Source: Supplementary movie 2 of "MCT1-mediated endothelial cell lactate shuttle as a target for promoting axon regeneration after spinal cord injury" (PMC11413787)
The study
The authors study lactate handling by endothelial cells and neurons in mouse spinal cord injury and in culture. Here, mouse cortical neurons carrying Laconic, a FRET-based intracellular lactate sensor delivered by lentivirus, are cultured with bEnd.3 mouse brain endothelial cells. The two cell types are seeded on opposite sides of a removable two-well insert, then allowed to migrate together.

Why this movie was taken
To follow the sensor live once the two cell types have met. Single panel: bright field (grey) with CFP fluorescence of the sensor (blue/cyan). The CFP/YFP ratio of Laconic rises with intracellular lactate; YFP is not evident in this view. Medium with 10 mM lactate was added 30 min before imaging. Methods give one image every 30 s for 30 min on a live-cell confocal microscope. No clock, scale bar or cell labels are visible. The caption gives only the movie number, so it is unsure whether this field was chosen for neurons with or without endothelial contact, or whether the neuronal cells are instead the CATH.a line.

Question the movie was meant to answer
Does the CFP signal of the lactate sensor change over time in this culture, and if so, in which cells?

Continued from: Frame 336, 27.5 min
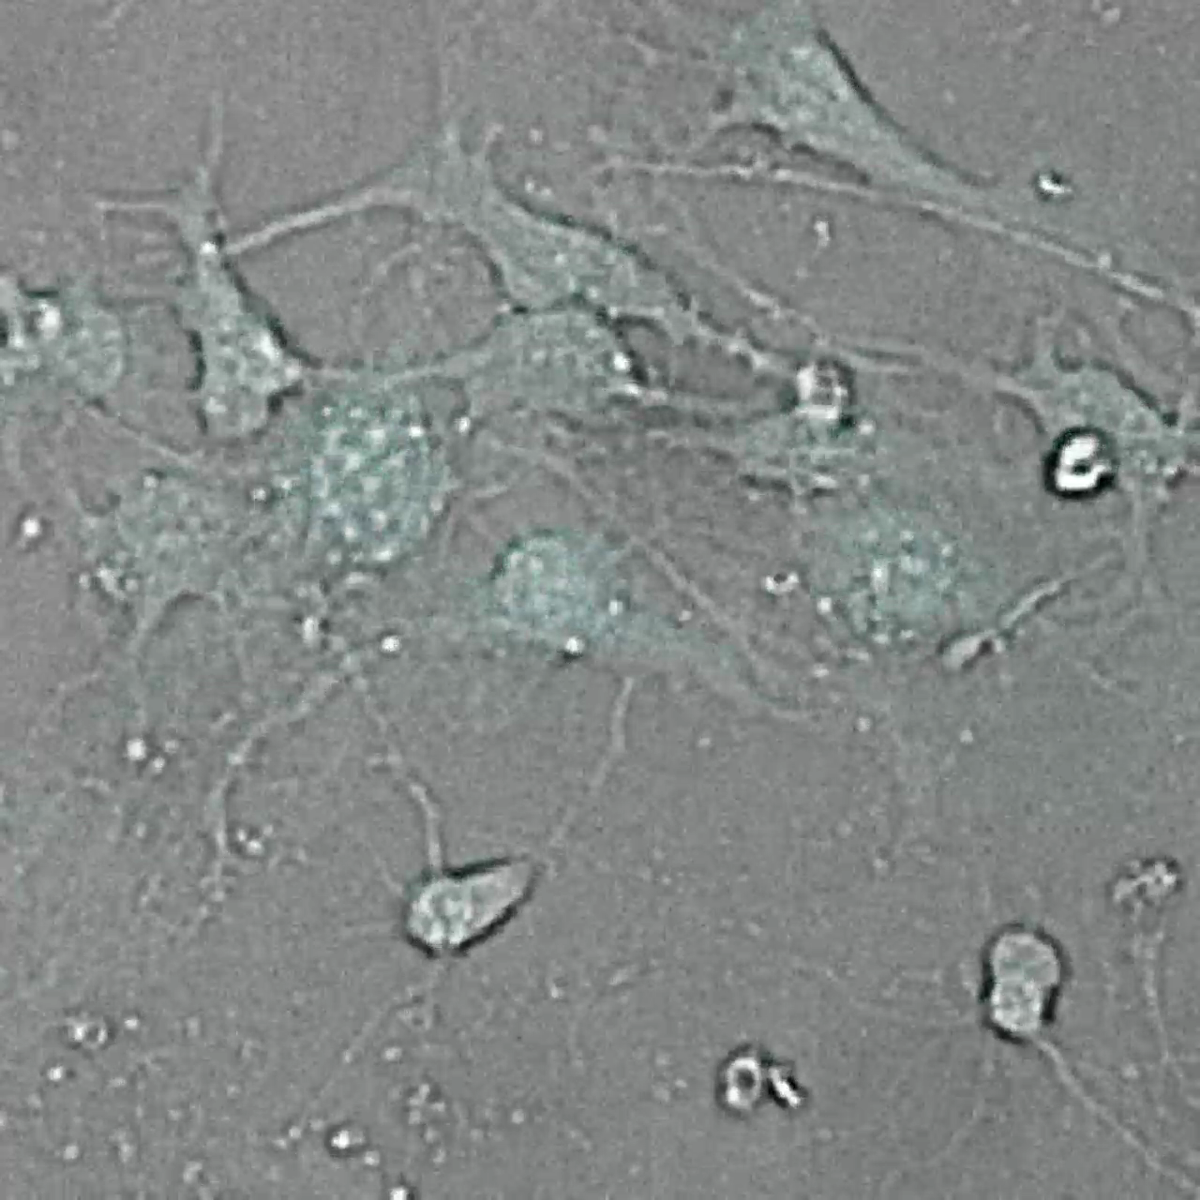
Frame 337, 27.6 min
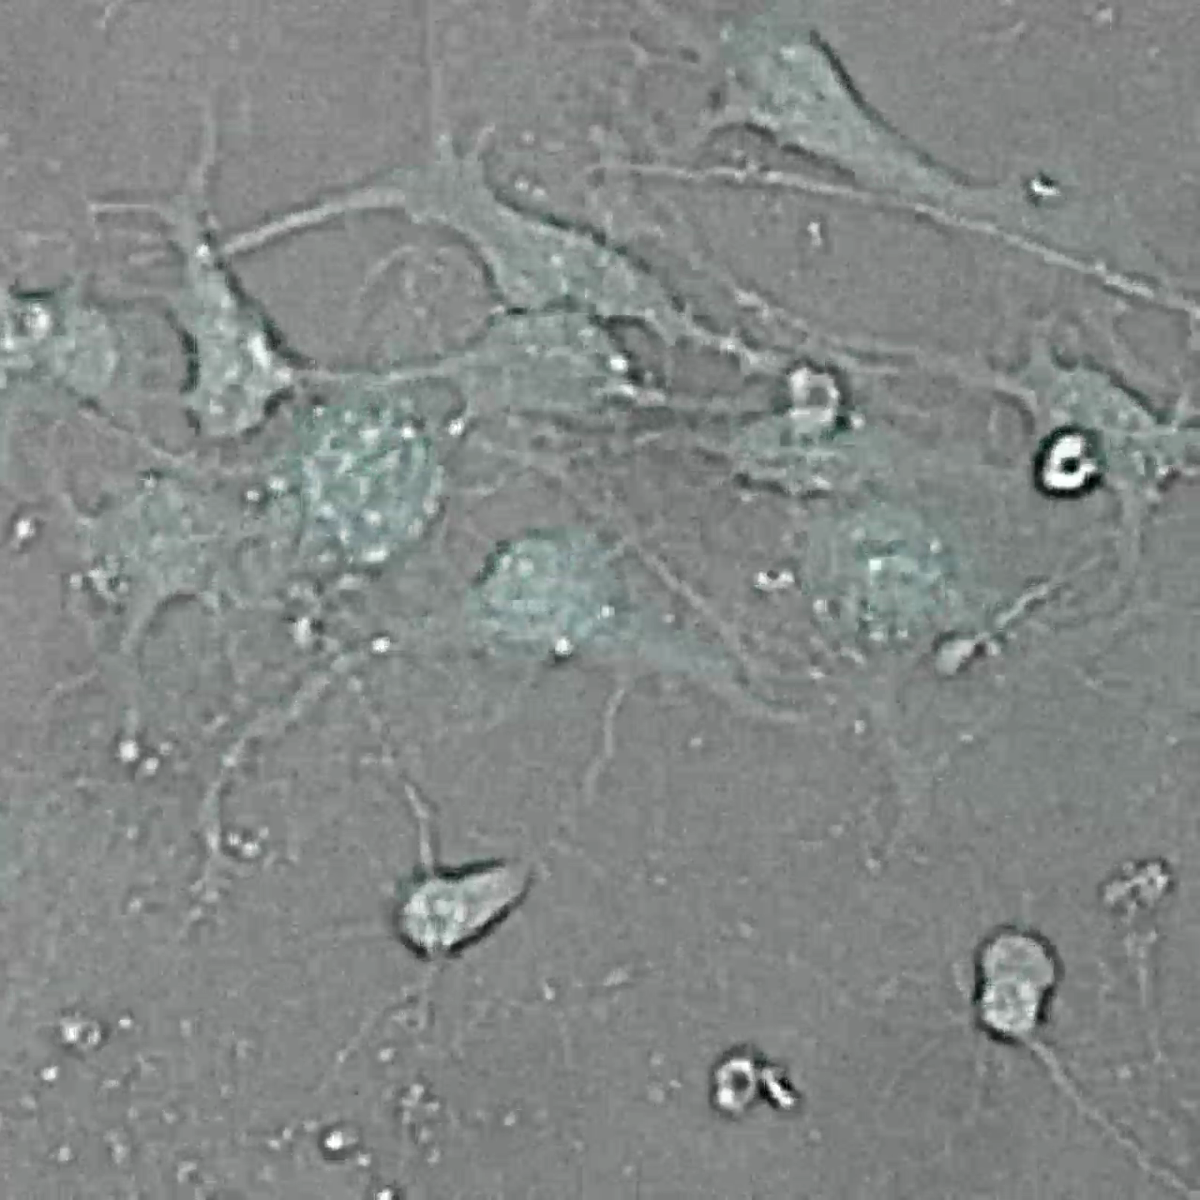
The neurons and spread cells show no lactate response in this new image, taken half a minute after the last: CFP stays in the same spread cells and both neuron-like somata. All cells and debris shift together by the same small amount, so this is stage or sample drift and not migration.

The edge cell's neighbour now shows a curved rim with a few fine strands inside the large gap. It could be a thin veil pushing in with ribs of actin, or retraction fibres left as a margin withdraws; one step cannot tell them apart. The edge cell keeps both links across the gap.

Within the granular spread cell, fewer granules are distinct and one bright granule persists near the centre, but fine texture is softened across the culture by compression in this first frame of the image, so transport is not shown. The compact bright cell's slender lower process traces only over its upper part, and the faint stretch toward the left-hand neuron is lost for the same reason; this does not count against a link.

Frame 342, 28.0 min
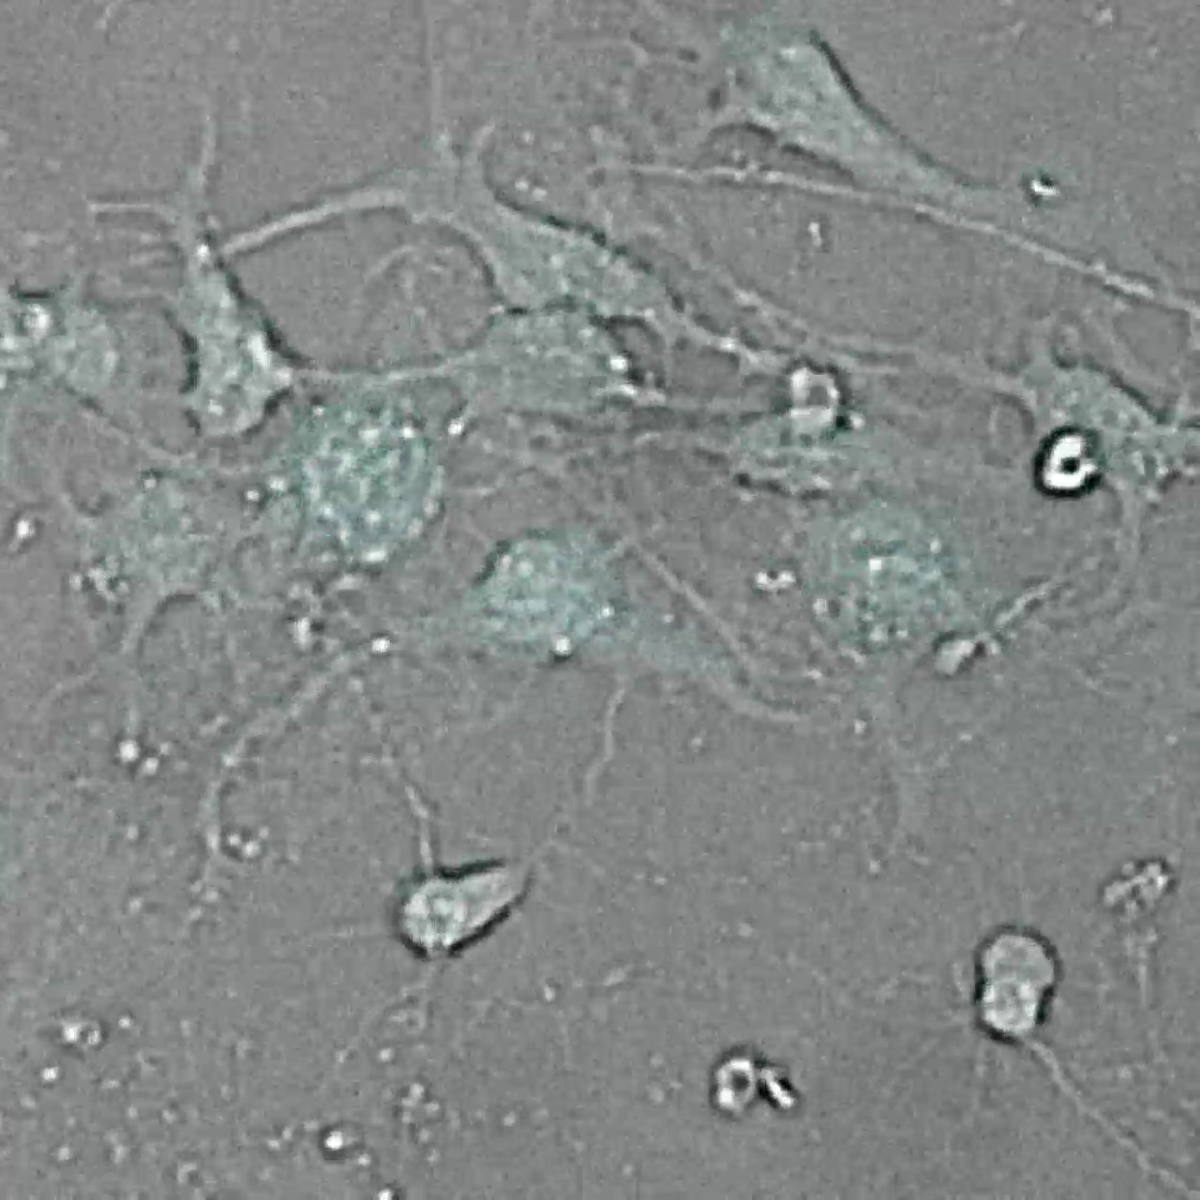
The neurons and spread cells cannot be followed further here, because the frames of this interval repeat one acquired image while its compressed detail fills in. Nothing that appears now is a biological event, and it adds no evidence on lactate.

The fuller picture does show the culture's layout at this moment better. The slender process below the compact bright cell traces again as a faint beaded line to the left-hand neuron's tapered tip, so it had not retracted. Short, fine neurites also show around that neuron's soma. The curved rim and strands in the large gap are clearer, and both of the edge cell's links are intact. Whether the neuron's membrane touches the compact cell is still unresolved, and nothing here shows lactate passing between them.

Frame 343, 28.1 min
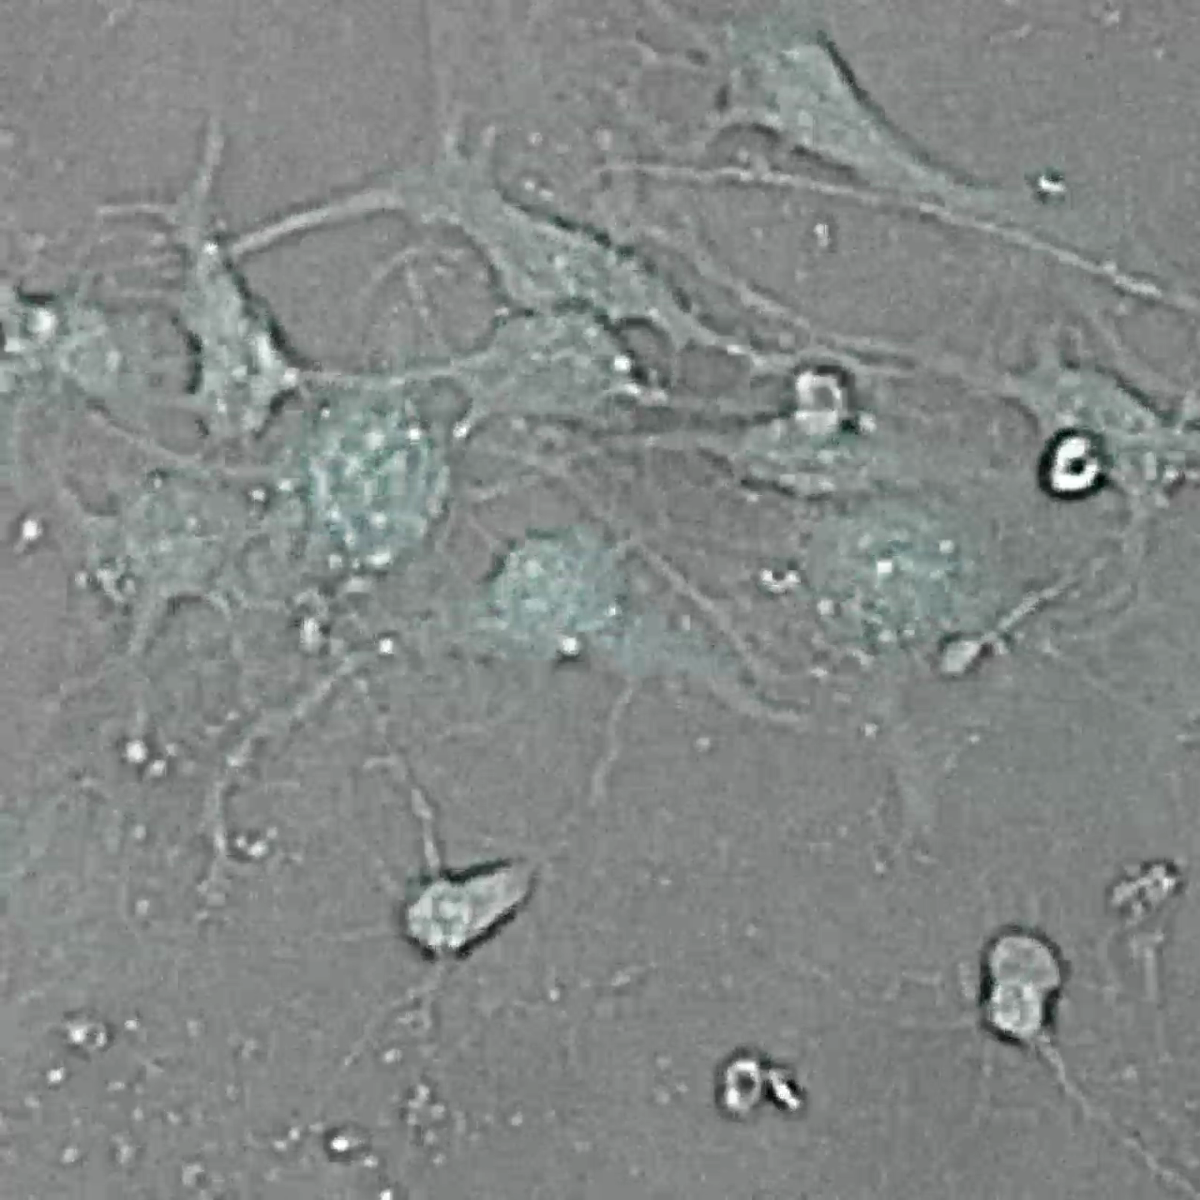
The neurons and spread cells keep the same sensor state from the last image to this one, half a minute later: CFP stays in the same spread cells and both neuron-like somata, and no cell brightens or dims beyond flicker. All cells and debris shift together by a small amount, so this is sample drift and not migration.

The edge cell's neighbour shows the clearest change. The strands it sends into the large gap become more distinct, with one thicker, bright strand running inward from the curved rim. This fits a ribbed, thin protrusion or retraction fibres better than debris, since the strands share a base and persist. The edge cell keeps both links, so the gap is reshaped without losing its attachments.

The rod's tail looks straighter and its bulb stays at the same end, with no net lengthening. The granular spread cell keeps its brightest granule near its centre, giving no clear evidence of directed vesicle transport. The faint stretch of process toward the left-hand neuron is hard to trace, but detail this fine is unreliable at the start of an image.

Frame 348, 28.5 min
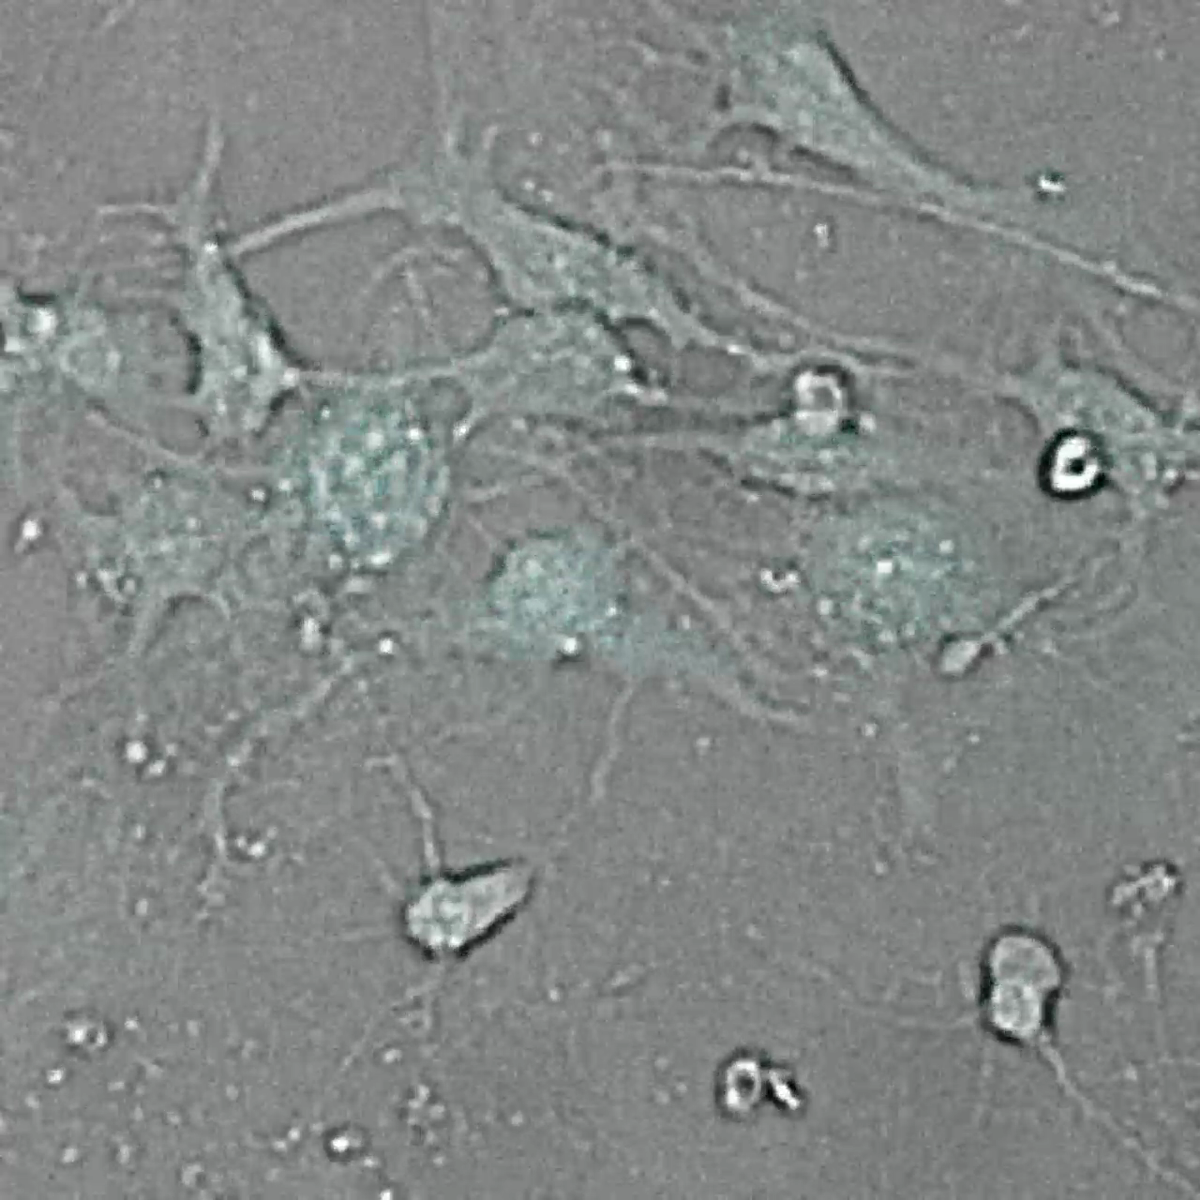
The neurons and spread cells show nothing new in this interval, since its frames repeat a single acquired image. Its unchanged CFP is therefore not further evidence of a steady sensor state.

In the settled image, the left-hand neuron's ascending neurite still runs from the soma to its bend and a short side branch, and the right-hand neuron's fine neurite on the side facing the other neuron traces as a thin curved line. Both lie where dark neurites lay at the start, so they are lasting structures. The neurite from the left-hand neuron's tapered tip is traceable only faintly near the soma, and its contact with the compact bright cell remains unproven. The strands inside the large gap fan out from the curved rim of the edge cell's neighbour, and the edge cell keeps both links.

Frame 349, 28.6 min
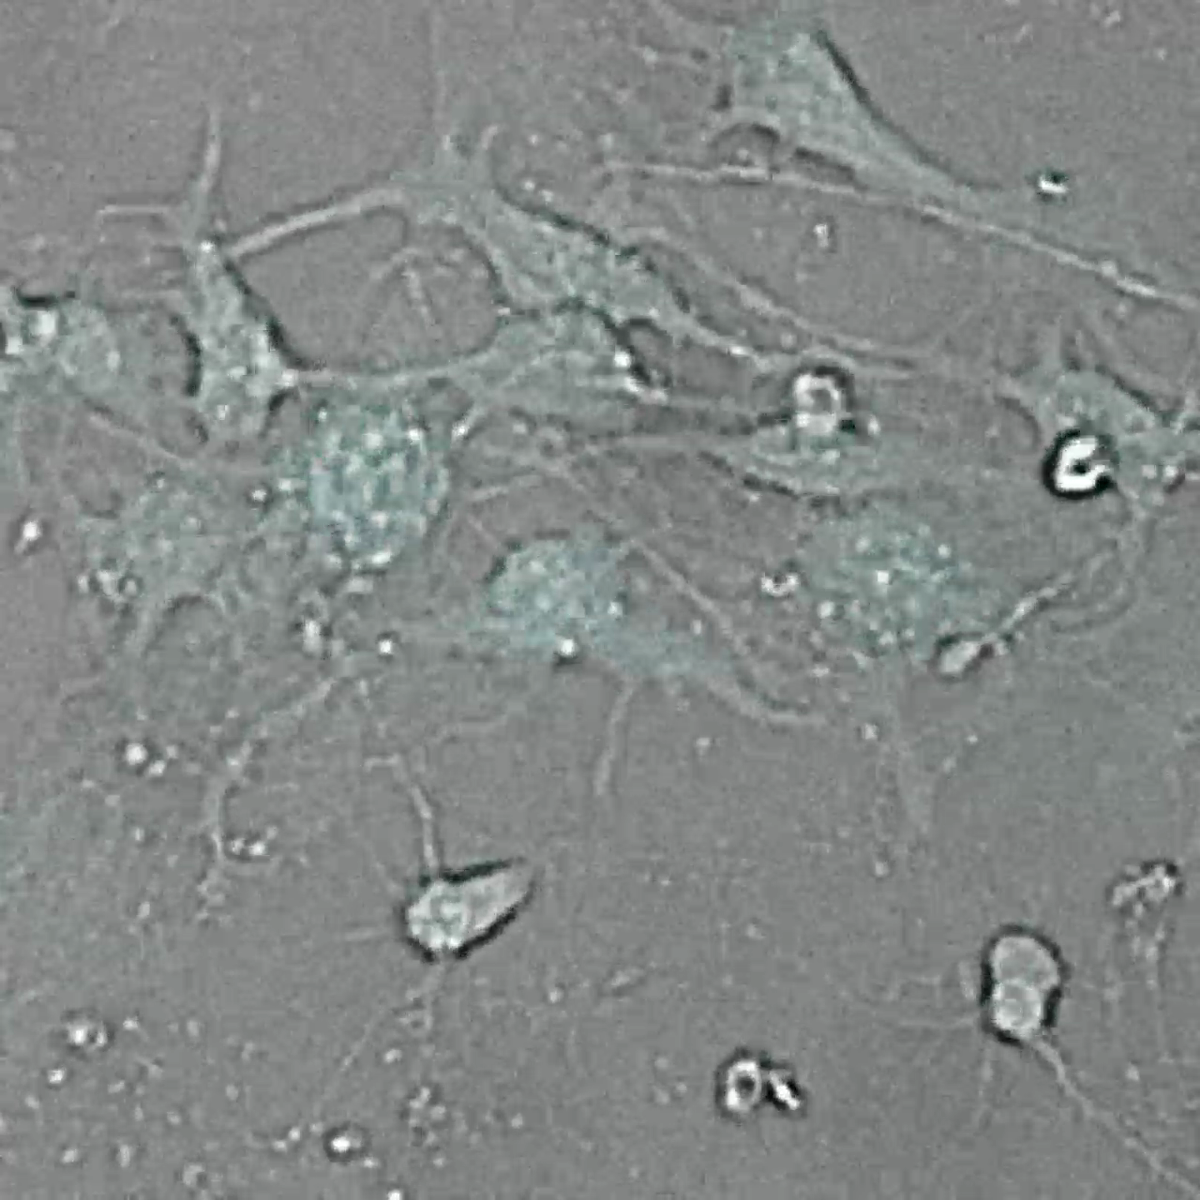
The neurons and spread cells keep the same sensor state over this half-minute step. CFP stays in the same spread cells and both neuron-like somata, with no brightening or dimming beyond flicker, as expected over so short a time whether lactate fluxes are balanced or the sensor is near saturation.

The left-hand neuron's ascending neurite now shows a clearer side strand, leaving near its bend and running toward the compact bright cell. A branch lay along this path in the first minutes, so it is probably a lasting branch coming back into view, though its own end is not resolved. The fan of strands in the large gap keeps its shape, and the edge cell keeps both links.

The smooth rounded cell beside the right-hand spread cell keeps the open, C-shaped refractile ring it has had for several minutes, with an intact dark rim, so there is no sign of rolling or rupture. The granular cell keeps its brightest granule.

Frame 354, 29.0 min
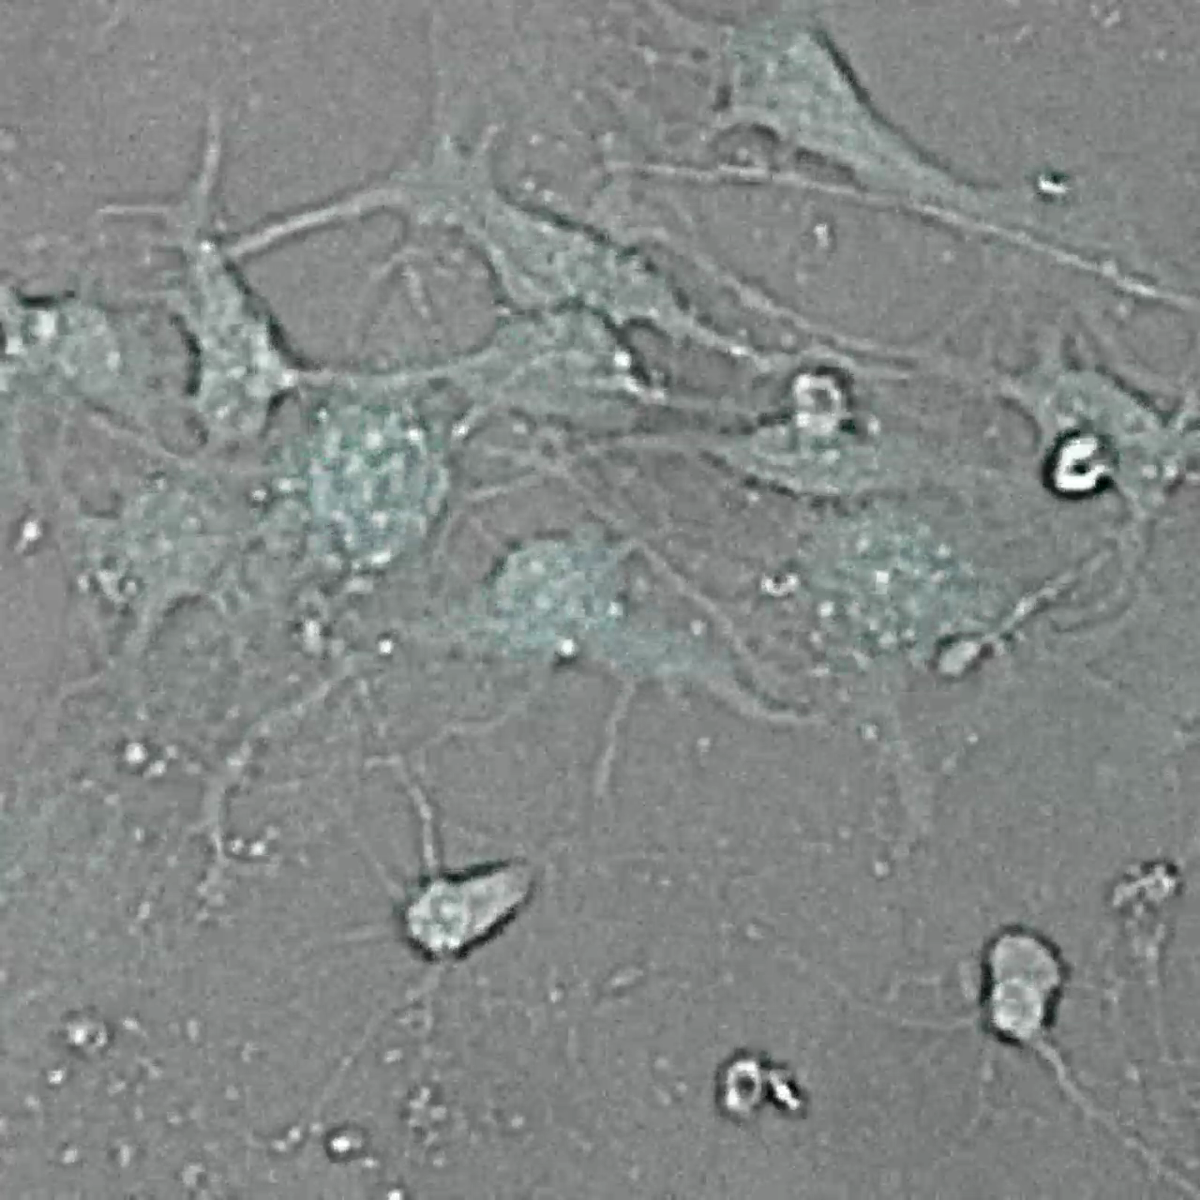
The neurons and spread cells give no new information on lactate here, because these frames repeat one acquired image and only its fine detail improves. No cell can be said to have moved or changed.

The improved detail helps with the wiring. The left-hand neuron's side strand traces almost continuously from the bend of its ascending neurite to the lower edge of the compact bright cell, the best evidence so far that a neuronal branch comes close to a spread cell. Crossing at different heights would look the same, so contact is unproven. The right-hand neuron's fine neurite on the side facing the other neuron is traceable along its earlier path. The smooth rounded cell keeps its C-shaped ring, as expected for a still image, and this says nothing either way about tilt. The edge cell keeps both links across the gap.

